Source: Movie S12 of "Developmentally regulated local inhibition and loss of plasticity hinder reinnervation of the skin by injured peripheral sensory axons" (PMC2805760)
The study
The authors cut peripheral axon branches of trigeminal sensory neurons in the head skin of live zebrafish with a femtosecond laser, image the axons for about 12 h, and ask what controls their behaviour at different ages.

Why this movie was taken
It belongs to a set testing Nogo Receptor/RhoA pathway components, with a GFP plus RFP control. The neuron shown probably expresses a dominant negative zebrafish Nogo Receptor (DN NgR) along with GFP, and was cut at 78 h post-fertilization. GFP, shown in grey, reveals the shape of the neuron. Single panel, confocal time-lapse; the yellow arrow in the first frame most likely marks the cut site. No clock or scale bar is visible in the frames seen; frame interval is not stated.

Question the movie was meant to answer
After the cut, what do the injured axon and its branches do, and where does any new growth go relative to the skin area the cut branch used to occupy?

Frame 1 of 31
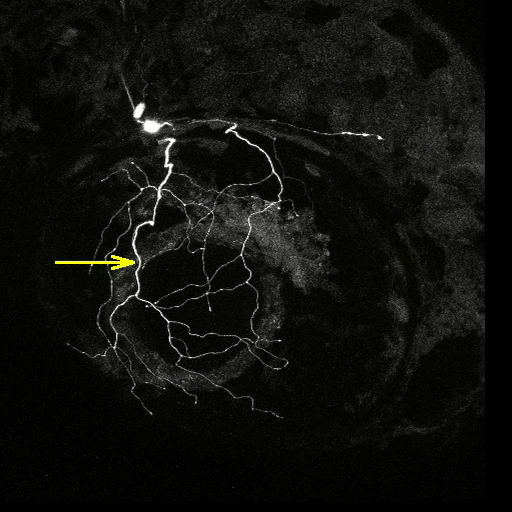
A trigeminal sensory neuron is innervating the head skin over and around the eye. Its bright cell body lies at the dorsal edge of the eye, beside a second bright body that may be another labelled neuron. A thin process leading away from the eye is probably the central axon. Peripherally, two thick trunks divide into fine branches; the breaks near the cell body probably reflect depth missing from the image, since the trunks beyond them are intact.

In larval fish these branches run as free endings within the epidermis and detect touch and noxious stimuli. Arbors spread during development, partly by mutual repulsion, then growth slows. Nogo Receptor can signal through RhoA to restrain the axonal cytoskeleton. If this cell expresses DN NgR, the test is whether blocking that brake lets a 78 h axon regrow, and whether it re-enters its former skin.

The neuron looks uncut: GFP is continuous through the arrowed trunk and into its distal branches, with no beading or fragmentation there. A cut at the arrow would isolate the branches below the fork from the cell body, while sparing the more proximal side branches and the second trunk, whose branches already reach into neighbouring and partly overlapping skin. GFP cannot show unlabelled neurons sharing this territory.

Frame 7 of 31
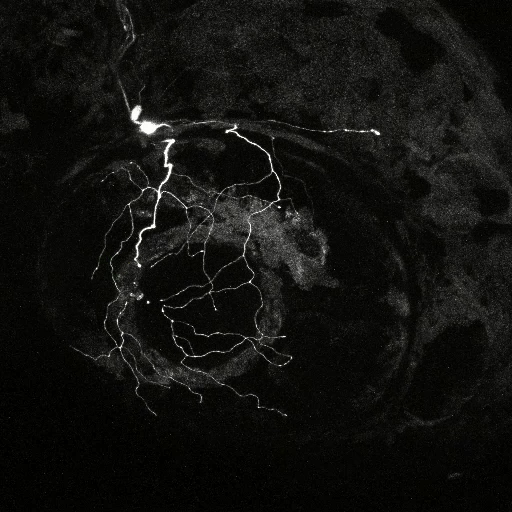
The neuron has now been severed at the arrowed site. Its proximal trunk ends there in a small bright swelling, probably a resealed tip where transported material collects. The stump has barely retracted and shows no outgrowth yet.

Beyond the cut, the axon has vanished down to the fork, leaving a few rounded GFP fragments, so the two daughter branches are now separate. Laser damage is the likelier cause, because severed zebrafish trigeminal axons reportedly lack acute dieback at the cut (PMC3780720). The fragments could be free debris or already inside phagocytes, which GFP cannot show. Farther out, the isolated branches are dimmer near the fork but still continuous. Severed axons typically persist through such a lag before abrupt Wallerian fragmentation, while NAD-dependent survival factors run down.

The spared side branches and second trunk keep nearly the same layout. A second-trunk branch over the lens is an apparent exception: its tip lay across the ventral daughter, but now the branch stops at that daughter, with one GFP dot about where the tip had been. No spared branch advances into the injured territory, which still contains the detached arbor, cut off from the cell body.

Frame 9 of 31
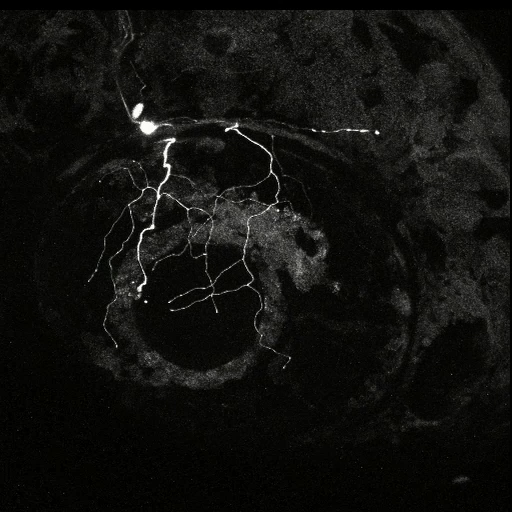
The detached arbor has completed Wallerian degeneration: its branches broke into scattered GFP dots nearly together, within one frame interval, and by now almost all that debris is gone. Spared branches that touch or cross it stayed intact, so destruction followed each axon's own loss of its cell body rather than a toxic change in the skin. In other severed axons, NAD loss through SARM1 drives this abrupt collapse. Keratinocytes probably engulfed the fragments, since they take up nearly all such debris in larval zebrafish skin (PMC10110399), with acidic phagosomes perhaps helping quench GFP; they are unlabelled here.

The proximal stump is now regrowing. Its thick tip edged forward as the arbor broke up, then advanced further into the gap, roughly along the old route, reaching the persistent rounded fragments near the fork. Neighbouring branches did not shift, so this is extension. When degeneration is delayed experimentally, regrowing trigeminal axons avoid areas still holding the severed branch (PMC7957880); the timing here fits, without proving cause.

The spared tips have not invaded the emptied skin.

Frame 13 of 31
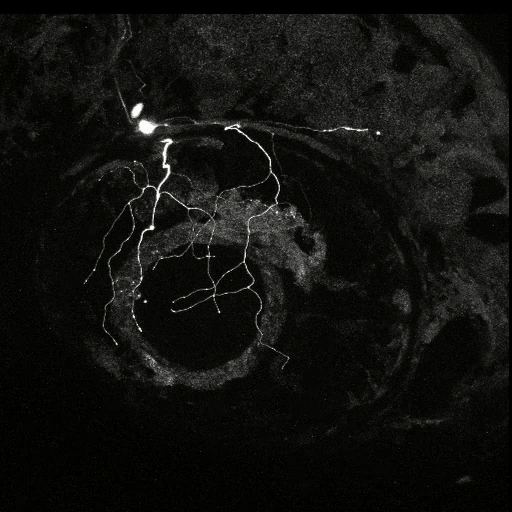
The regrowing axon has passed the old fork and entered skin once supplied by the detached arbor. Its thick tip first bent sharply toward the nearest spared branch, then growth turned ventrally along the lens margin. The largest advance came just after that turn, followed by smaller steps. The turn could reflect contact repulsion, as between developing trigeminal axons, or a change in substrate. A faint strand lies between the turning point and the spared branch, but debris grains there make it uncertain whether this is a process left by the first tip.

The blunt, thick end has become a slender shaft. The bright swelling persists at an old bend proximal to the cut; it was already there before injury, so it is not a retraction bulb. Growth probably depends on microtubules extending behind an actin-driven tip, with membrane and cytoplasm spread along the new length. The axon grew past the persistent rounded fragments, so this debris did not block it. Reduced RhoA braking fits this advance, but this movie alone cannot credit DN NgR.

Most spared branches keep their positions. One ending over the lens lengthens slightly across a sister branch, within skin the cut had not emptied. Reinnervation of the vacated skin therefore comes from the injured axon itself.

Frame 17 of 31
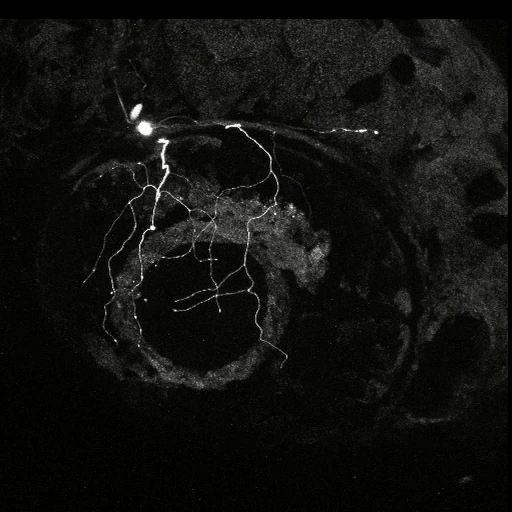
The injured axon has probably formed a fork: its main tip slows while a thin side branch reaches a spared neighbour. The main tip crept ventrally along the lens margin in small steps, covering about a third of the distance it gained over the previous four frames, and had nearly stopped by the end. The side branch leaves at the earlier turning point, near the old fork. Its thick end lay across the nearest spared branch at frame 14, and a bulb now sits just beyond that branch, joined to the turning point by a faint arc. The arc is dim, so a sprout from the spared branch remains possible.

The newest main shaft is thin and beaded but traceable to its tip. The beads are probably varicosities or packets of transported membrane and organelles, rather than renewed degeneration. Slowing could reflect limited supply, now perhaps shared between two tips, waning injury-induced growth, or local inhibitory cues; GFP cannot separate these.

The main tip has drawn level with the spared branch's ending without meeting it, yet the probable side branch crosses the same neighbour. Avoidance is therefore not absolute, although the two could lie at different depths. The spared branches otherwise hold their positions.

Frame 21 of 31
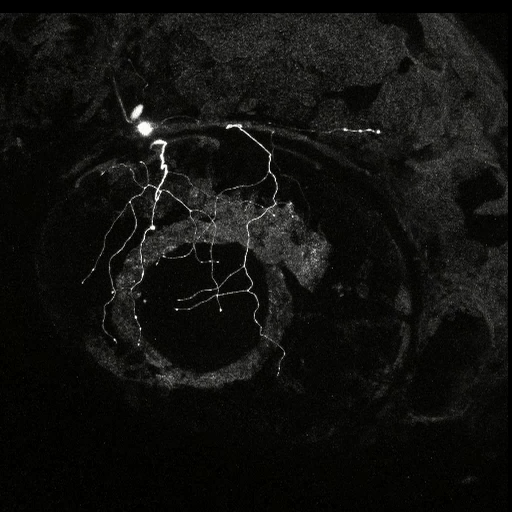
The main tip of the regrowing axon has stalled. It stays on the ventral part of the lens margin, near the neighbouring spared ending, and moves no more than nearby branches do with the tissue. It does not retract, and the shaft remains continuous, so this looks like a stable pause rather than dieback. The bulb of the probable side branch also stays just past the spared branch. Both tips may have met contact-mediated restraint, an unfavourable substrate or waning growth drive. If DN NgR is expressed, blocking that receptor does not ensure continuous growth, and other brakes could still act.

The neuron can still grow elsewhere: an uninjured branch of the second trunk, across the lens, extends its tip slightly ventrally. Part of this advance comes from its bend relaxing as the branch shifts dorsally, but its total length also increases a little. The tip moves into skin where an end loop of the detached ventral daughter had lain, so limited compensation is possible, although ordinary arbor remodelling would look the same. Most other spared endings hold their positions, leaving most of the former territory without this neuron's branches.

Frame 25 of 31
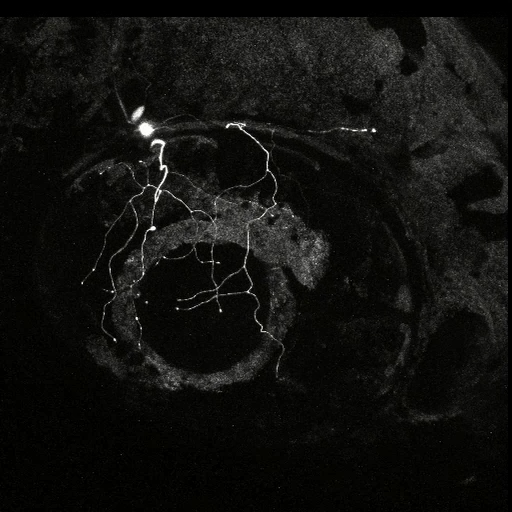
The probable side branch of the regrown axon resumes growth while the main tip remains stalled. From the bulb just past the spared branch, a thin twig now extends away from the vacated skin, into skin between uninjured branches. Back toward the regrown axon, the connecting strand is straighter and meets it at a sharper fork, perhaps because the branch is under tension. The main tip holds its place near the spared ending, with its beaded shaft intact. One tip can thus grow while the other pauses, so the neuron's growth drive is not simply exhausted; local contact, skin or unequal supply may matter more.

The spared arbor is quiet. The branch across the lens that had been extending gains almost no further length, so its growth was brief. Along the process at the dorsal eye margin, bright varicosities merge and separate while its end shifts back only slightly, partly with the tissue; this probably reflects cytoplasm and organelles being redistributed rather than dieback. Most of the vacated skin still lacks visible branches from this neuron.

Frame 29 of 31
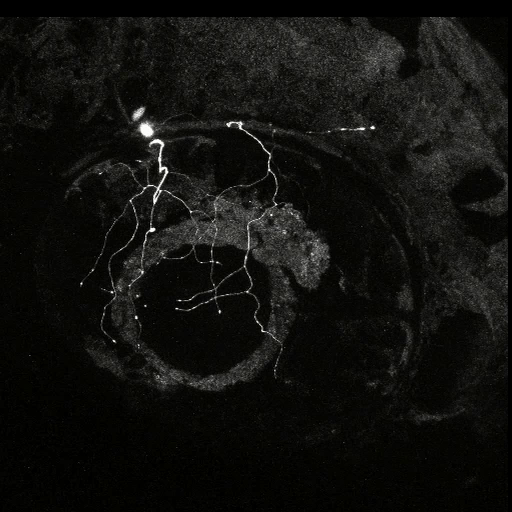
The regrown axon has not resumed growth at its main tip, which stays near the nearest spared ending on the ventral lens margin without retracting. Its last stretch looks fainter and more broken into beads, but uninjured fine branches dim at the same time, so a small focus or signal change is likelier than degeneration. The probable side branch persists: its bulb and twig remain beyond the spared branch, with no clear further advance. Its maintenance argues against a transient filopodium.

The shaft proximal to the cut has thinned since early regrowth, much more than the trunk above the spared side branches. It may have given up membrane and cytoplasm to the new growth, or narrowed because it now supplies a smaller arbor. The pre-existing swelling at its bend therefore stands out without having enlarged.

The spared arbor is equally steady. The branch across the lens has stopped extending, and the process along the dorsal eye margin only redistributes its varicosities while its end holds position. With uninjured endings also still, the pause may reflect a mature arbor's general restraint on growth as well as local barriers.

A few isolated GFP dots persist beside the regrown shaft, probably uncleared axon debris. Much of the vacated skin still lacks this neuron's branches.

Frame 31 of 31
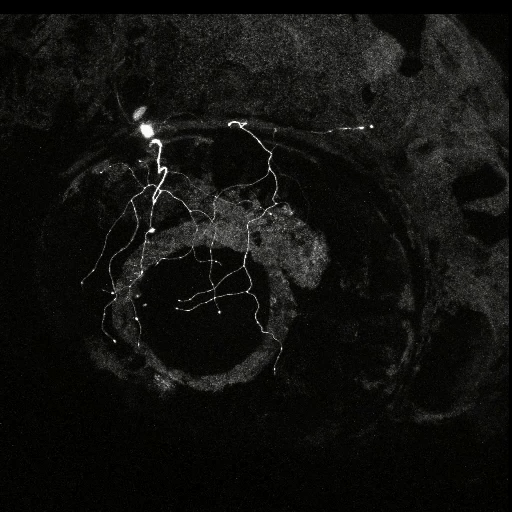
The neuron ends the movie with its regrown axon paused but intact. Its main tip still sits near the spared ending on the ventral lens margin, and the final stretch is again traceable as a nearly continuous line. That recovery supports the earlier view that its fading was a focus or signal change, not degeneration. The probable side branch also remains: a faint strand runs from the fork in the regrown axon to the spared branch, and the twig continues beyond. The spared branches show little further change, and varicosities in the dorsal process still shift while its end stays put.

Over the whole movie, the injured axon itself returned to its former skin as the detached arbor was cleared, with one main line and probably one side branch that left the vacated area. This neuron's touch coverage there probably remains partial. Spared branches added little, apart from a short extension at the far edge. If DN NgR is expressed, regrowth fits release of a RhoA-linked brake, while the later stall suggests other limits remain. Assigning cause requires comparison with the GFP plus RFP controls, and whether the regrown ending senses touch is untested here.

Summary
Trigeminal sensory neurons supply head skin with free touch-sensitive endings. This neuron had two trunks over the eye. With no clock or stated interval, times are frame numbers; the study's recordings ran about 12 h. Frames 1 to 6 are one held picture, so frame 7 is the first view after the cut.

At frame 1 the arrowed trunk looked intact. By frame 7 it was cut, with its distal branches continuous but dimmer. By frame 8 they had fragmented and by frame 9 largely cleared, while crossing spared branches survived. This is Wallerian degeneration, with debris probably engulfed by unlabelled keratinocytes, as in other larval zebrafish skin (PMC10110399).

The stump advanced as the detached arbor broke up, reached the old fork near frame 9, passed it by frame 11 and stopped at about frame 16, leaving a thin, beaded line near a spared ending. Near the old fork it probably also formed a side branch, which lay across a spared branch by frame 14 and extended a twig beyond it around frames 22 to 25. Most spared branches kept their layout. Reduced RhoA braking could explain the regrowth, while contact, substrate or limited supply could explain the stall.

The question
The movie answers this partly. The detached branches degenerated (frames 7 to 9), and the injured axon regrew into its former skin (frames 9 to 16), restoring a short main line that lasted through frame 31. Its probable side branch left the vacated area for skin between spared branches. Most of the former territory stayed empty of this neuron's branches.

No spared branch clearly invaded the core of that territory. The second-trunk branch across the lens extended slightly between frames 17 and 22, at the far edge where a detached end loop had lain, so minor compensation cannot be excluded. One neuron cannot show whether DN NgR caused regrowth; the transgene's identity is inferred, and controls are needed.

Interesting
1. The trunk below its spared side branches loses about half its GFP signal between frames 9 and 31, while the trunk above them changes little. A swelling at a bend proximal to the arrow was present before the cut and only stands out as the shaft thins. Existing axon may supply material to new growth, or may narrow with its smaller arbor. Thinning: fairly sure; cause: speculative. Test with membrane, mitochondrial and microtubule markers.

2. The main regrown tip stops level with a spared ending without meeting it, yet its probable side branch crosses that same spared branch, and sister branches cross over the lens. Avoidance may therefore depend on depth or on tip state. Pattern: fairly sure; repulsion: unsure. Test by ablating the spared ending and imaging depth with a skin marker.

3. The twig beyond the spared branch is probably the end of the regrown side branch, because a thick process lay across that spot at frame 14 and a faint strand links it to the regrown axon through frame 31. It could instead be a sprout of the spared branch. Twig: sure; origin: moderately sure. Cut the regrown axon just proximal to its fork: the twig should degenerate only if it belongs to that axon.

